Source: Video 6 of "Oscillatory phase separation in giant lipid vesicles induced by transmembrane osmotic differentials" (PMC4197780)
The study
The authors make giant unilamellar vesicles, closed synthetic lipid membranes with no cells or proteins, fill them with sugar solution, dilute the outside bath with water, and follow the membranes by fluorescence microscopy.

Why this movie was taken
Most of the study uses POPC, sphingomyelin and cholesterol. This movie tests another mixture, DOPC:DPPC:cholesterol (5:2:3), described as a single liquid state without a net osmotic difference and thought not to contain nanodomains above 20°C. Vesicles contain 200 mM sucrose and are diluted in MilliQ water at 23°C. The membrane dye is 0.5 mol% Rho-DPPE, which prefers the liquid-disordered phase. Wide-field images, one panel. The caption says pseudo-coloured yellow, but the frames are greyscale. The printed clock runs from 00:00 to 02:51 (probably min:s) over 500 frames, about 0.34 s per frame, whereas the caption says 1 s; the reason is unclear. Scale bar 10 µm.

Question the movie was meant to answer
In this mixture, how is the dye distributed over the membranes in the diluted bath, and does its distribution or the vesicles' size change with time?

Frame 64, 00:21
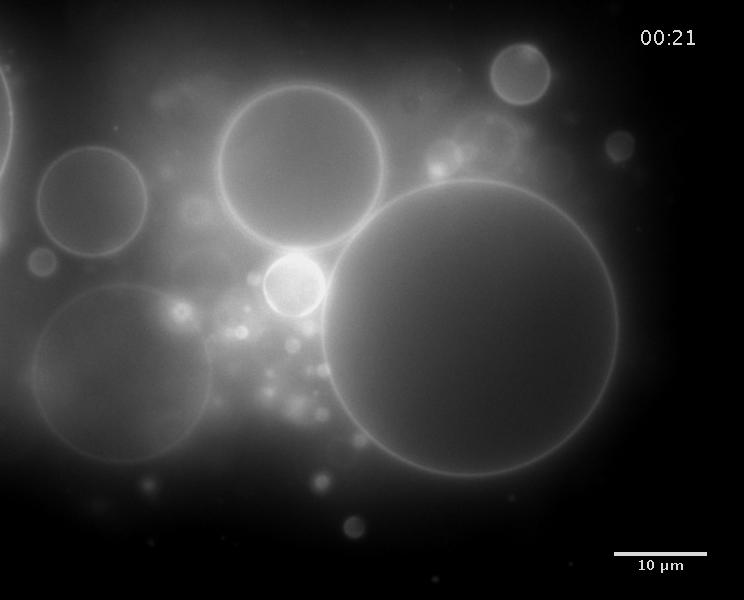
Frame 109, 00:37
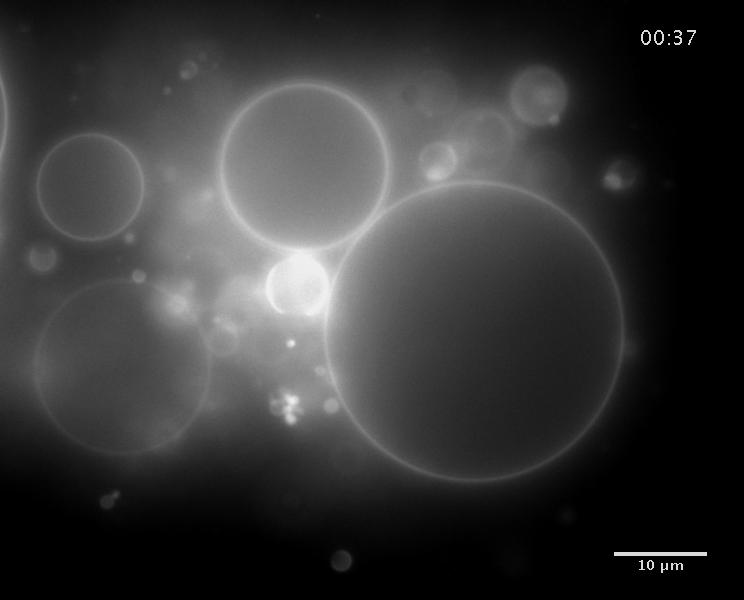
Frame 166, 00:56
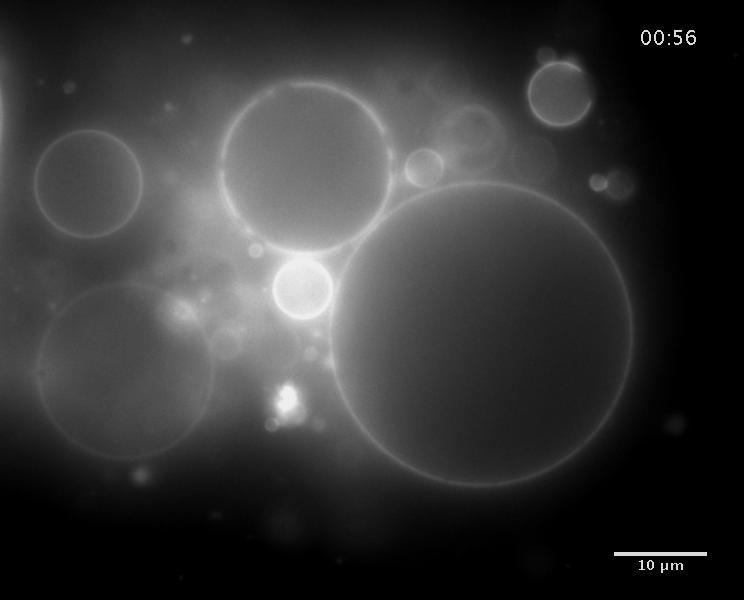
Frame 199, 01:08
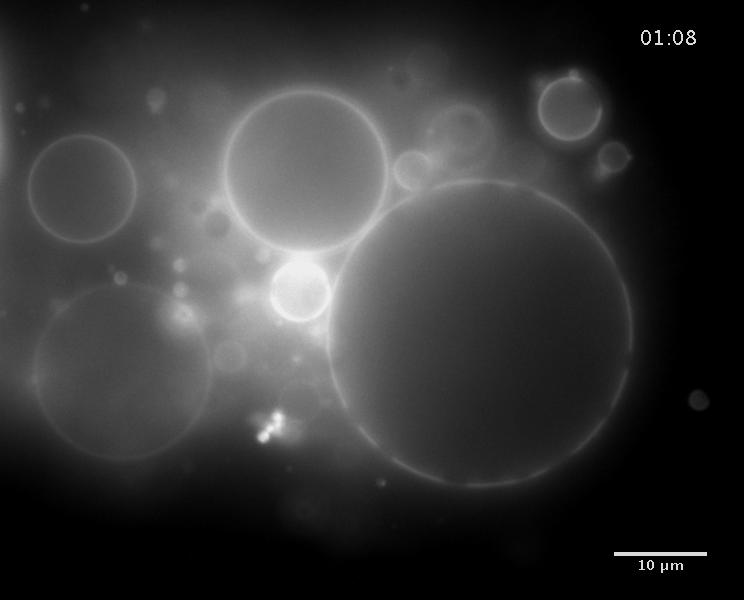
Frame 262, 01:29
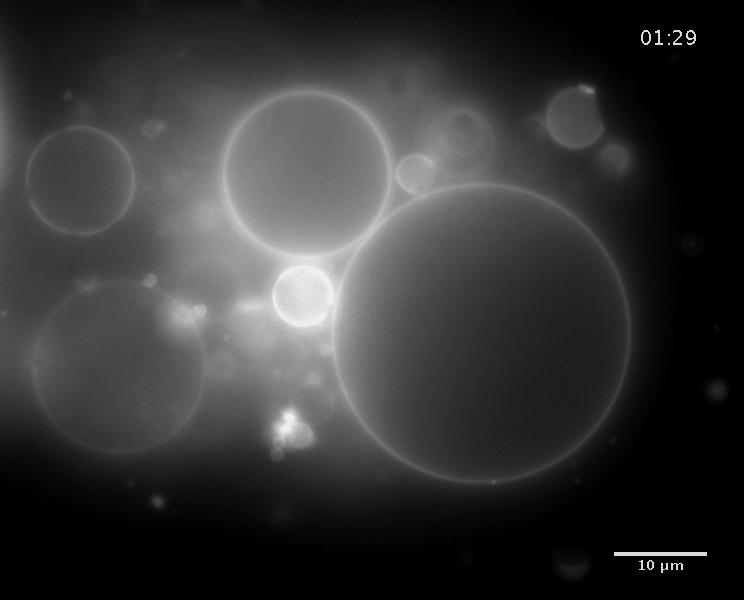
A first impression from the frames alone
A protein-free membrane cycles repeatedly between mixed and demixed lipids in step with osmotic swelling and abrupt shrinkage. Seen: the diameter creeps up, the Rho-DPPE rim breaks into dashes, the diameter drops 3.6-5.5% within one image interval, and the rim evens in about 1-2 s; this repeats in several vesicles. Known: osmotically loaded vesicles can open transient pores and reseal. Inference: tension crosses a demixing boundary on each cycle. The background describes this mixture as one liquid state without domains at this temperature, so repeated micrometre-scale demixing is not expected from composition alone.

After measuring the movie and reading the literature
Swelling lipid vesicles repeatedly unmix, burst and remix
In three protein-free lipid vesicles in dilute water, the membrane lipids separated into patches as the vesicle neared its largest size and mixed again after an abrupt shrinkage (clearly in 6 of 8 well-measured shrinkages); this is the main result of the source paper, which cites this movie for it.

What is missing comes first: no isotonic, set-tension or dim-light control of this lipid mixture is among the movies, and size coupling could not be confirmed in the other movies, where my fits failed (0 of 2). The cause therefore stays untested.

When a sugar-filled vesicle sits in dilute water, water enters and the membrane is stretched. Circle fits show a sawtooth. The largest vesicle (about 32 um) swells slowly and loses 3.5-3.9% of its diameter within one frame, three times; its neighbour loses 4.3-5.3%, four times; a third vesicle has one trustworthy drop. Before 6 of these 8 drops the dyed rim clearly breaks into dashes. Before one it does so weakly, and before one not clearly. In the two best-measured vesicles, gaps start after 2.7-5.2% growth, then merge and widen. After the drop the rim is nearly even within 0.3-1.4 s. In 5 of 6 scored bursts much of the pattern survives into the first frame after the drop. In the sixth it was already fading one frame before.

Focus, rotation, bleaching and repeated frames do not explain this: vesicles in one field burst at different times, and gaps persist and merge over many frames. The left vesicle does drift in focus, and its later sizes are not used. Domains also come and go in Videos 2, 3 and 7, in another mixture, and not in isotonic Video 1.

The best explanation is osmotic swelling, opening of a short-lived pore, partial solute loss and resealing, with lipids separating in the swollen state. Tension was not measured and no pore is resolved here. 'Tension crosses a mixing boundary' is therefore an inference; the authors suggest pressure and tension together, partly because of this mixture.

None of the main finding is new. It is the title result of the source paper, which names Video 6 as showing it. Figure 4 already shows the 3% size change with domains at the maximum and a control swelling without domains, and Figure 5 shows pores. The nearest other paper that I opened reports osmotic effects on phase separation in the same three lipids. What remains is numbers: onset growth, remixing time, and a hint from one vesicle that remixing slows as domains coarsen, which the neighbour does not clearly support. The observation is sound; its interest as a discovery is low.

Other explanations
1. Focus or rotation making the gaps (about 2%). Against: gaps appear around the visible rim together, merge, and end at size steps in vesicles bursting at different times. For: the left vesicle does drift in focus. 2. Light as sole cause (about 5%). Against: the pattern reverses within about a second under unchanged illumination, and the authors report cycling with sparse illumination in POPC:SM:Ch. For: no dim-light control of this mixture; a slow light-driven shift of the boundary is not excluded. 3. Tension merging pre-existing nanodomains rather than crossing a boundary (about 25-30%, within the favoured explanation): wide-field images cannot separate these. 4. Display or splicing artefact (about 1%): no repeated frames, and the largest frame differences coincide with bursts.

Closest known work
PMC4197780 (source, opened): same movie, same claim; leaves Video 6 unquantified. PMC9415386 (opened, passages): DOPC/DPPC/Chol vesicles diluted in MilliQ water; osmotic pressure raises line tension, and it states that tension promotes phase separation; no burst cycles in the passages read. Hamada 2011 and Wongsirojkul 2020 seen only as its citations. PMC10859933 seen only as a search result: externally imposed osmotic cycles. Left as new: only the numbers (onset growth, remixing time) for this mixture.

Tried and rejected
Full-rim unevenness of the neighbour was contaminated by contacts, so a clean sector was used, but burst 23 was not rescored there. Fits to the bright, top-right and later left vesicle are spoiled by glare, gaps or focus. Outer-edge fits in Videos 2 and 7 failed: Video 7's fitted diameter fell from about 135 to 130 px with domains reappearing at the smaller value, and a threshold-area measure showed only a small step on domain loss. A common onset growth for all vesicles was rejected (2.7-5.2%). A water-permeability estimate was dropped because bath concentration is unknown.

